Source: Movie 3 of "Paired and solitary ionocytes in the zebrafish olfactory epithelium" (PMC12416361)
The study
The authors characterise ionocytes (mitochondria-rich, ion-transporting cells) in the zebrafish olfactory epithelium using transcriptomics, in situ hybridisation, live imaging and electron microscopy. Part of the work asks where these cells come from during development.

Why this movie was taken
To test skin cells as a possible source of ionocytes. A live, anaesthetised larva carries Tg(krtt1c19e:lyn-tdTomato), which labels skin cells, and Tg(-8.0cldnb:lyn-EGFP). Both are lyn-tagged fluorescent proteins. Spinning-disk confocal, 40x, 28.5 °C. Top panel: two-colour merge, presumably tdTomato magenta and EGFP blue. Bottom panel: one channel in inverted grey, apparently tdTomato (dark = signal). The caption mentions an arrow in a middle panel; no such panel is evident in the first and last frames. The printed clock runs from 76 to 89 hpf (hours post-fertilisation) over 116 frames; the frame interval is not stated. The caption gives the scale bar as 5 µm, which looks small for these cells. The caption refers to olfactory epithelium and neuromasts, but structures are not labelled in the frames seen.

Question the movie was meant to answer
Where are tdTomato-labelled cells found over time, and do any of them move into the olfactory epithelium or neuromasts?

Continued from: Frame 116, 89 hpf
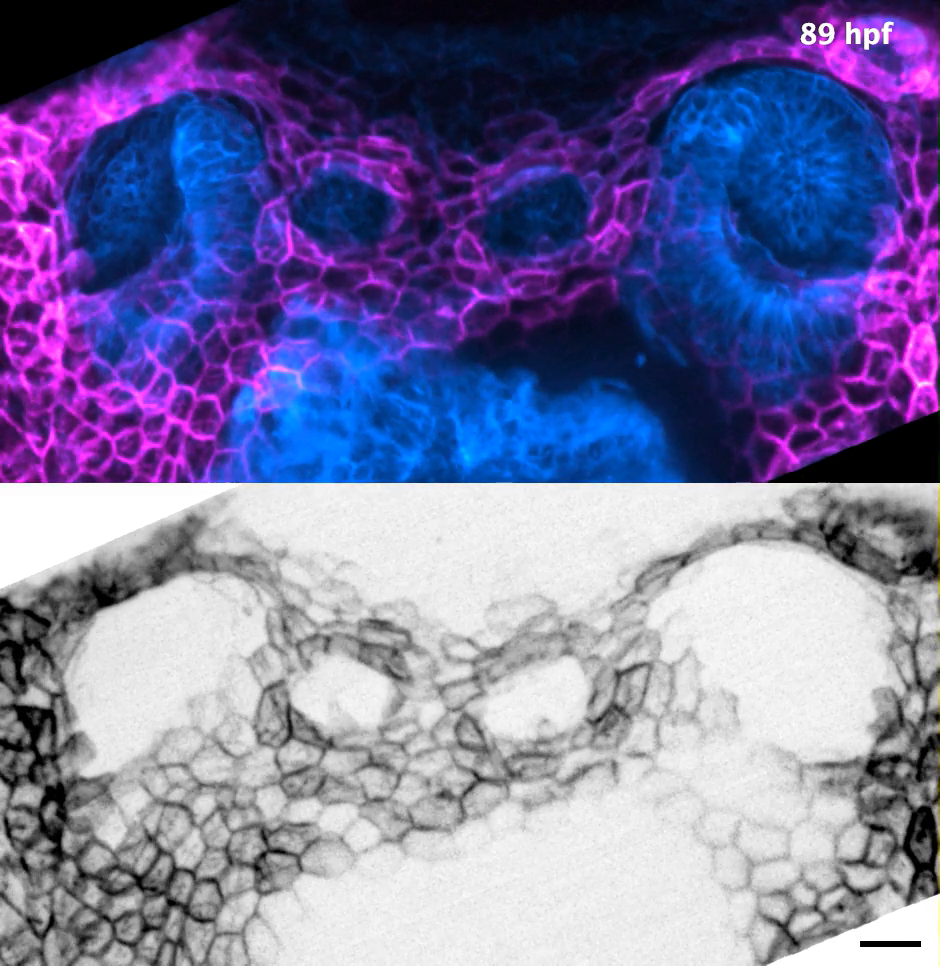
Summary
Keratinocytes form a cohesive skin sheet around two olfactory pits and two small presumed neuromasts. Ionocytes are thought to regulate ions at such sensory surfaces. In neuromasts, other work shows that a basal skin precursor divides and the resulting pair invades (PMC11528218).

At 76 hpf no clear tdTomato-outlined cell lay inside any organ. A labelled lobe probed the anterior rim of the larger neuromast at 76–77 hpf, extended inward again at 79 hpf, and by about 80 hpf had become a closed body inside it. That body was two-lobed at 81 hpf, rounded up, then faded by the end of 82 hpf through depth change, label loss, shedding or death. In the smaller neuromast, a rounded cell emerged beside a brightly labelled cluster at 79 hpf and slid along the posterior rim. A second cell in the larger neuromast travelled from the side to the posterior rim between about 80 and 84 hpf. From 84 hpf both had labelled profiles inside the posterior edge, and these stayed there, with varying clarity, until 89 hpf.

These cells were probably exchanging contacts with neuromast cells, although movement through the imaged depth changed how well they showed. Most surrounding keratinocytes held their places, and neither olfactory pit gained a clear labelled cell.

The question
Labelled skin cells surrounded all the sensory organs throughout, and some moved into both neuromasts. The evidence is the closed body at 80–81 hpf, the slow travel along both posterior rims, and profiles that then persisted inside for about five hours; partitions at 81, 84 and 85 hpf and paired rings at 88 hpf suggest pairs. The profiles stay next to the rim, full depth is not shown, and nothing here shows ionocyte fate.

In the olfactory pits, labelled cells lined the rims throughout but no clear one appeared inside, apart from brief specks too small to be cells. The same view and label revealed entry into the neuromasts, so this is a meaningful contrast: it gives no support for skin cells entering the olfactory epithelium in this window. In the study's nuclear-reporter recordings, marked olfactory ionocyte pairs first appear at about 85–90 hpf, without visible invasion in the authors' account. Entry earlier, later, at another depth or after label loss is still not excluded.

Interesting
Cells in both neuromasts travelled along the rim for three to four hours and inserted at the posterior edge. This could mark a preferred entry site, or simply where the organ's contacts yield. I am fairly sure of the route, less of the reason. Full-depth stacks with photoconverted single cells, followed by ionocyte markers, would test it.

The tdTomato of the inserted profiles dimmed late, at 88–89 hpf, while skin elsewhere barely changed. They could be sinking out of depth or diluting the skin label as they change fate. Confidence is low; a permanent lineage label would separate these, and would also show whether olfactory ionocytes come from skin cells that lost the transgene.

An EGFP-labelled palisade behind one pit became clearer as the overlying tdTomato faded. This began at 76 hpf: tdTomato signal there fell about fivefold over the movie, against about a quarter in distant skin, while EGFP stayed nearly constant. The skin is therefore probably moving out of the imaged depth as the head turns or grows, rather than the epithelium newly forming. Three-dimensional measurements of cell height and skin position across several larvae would check this.

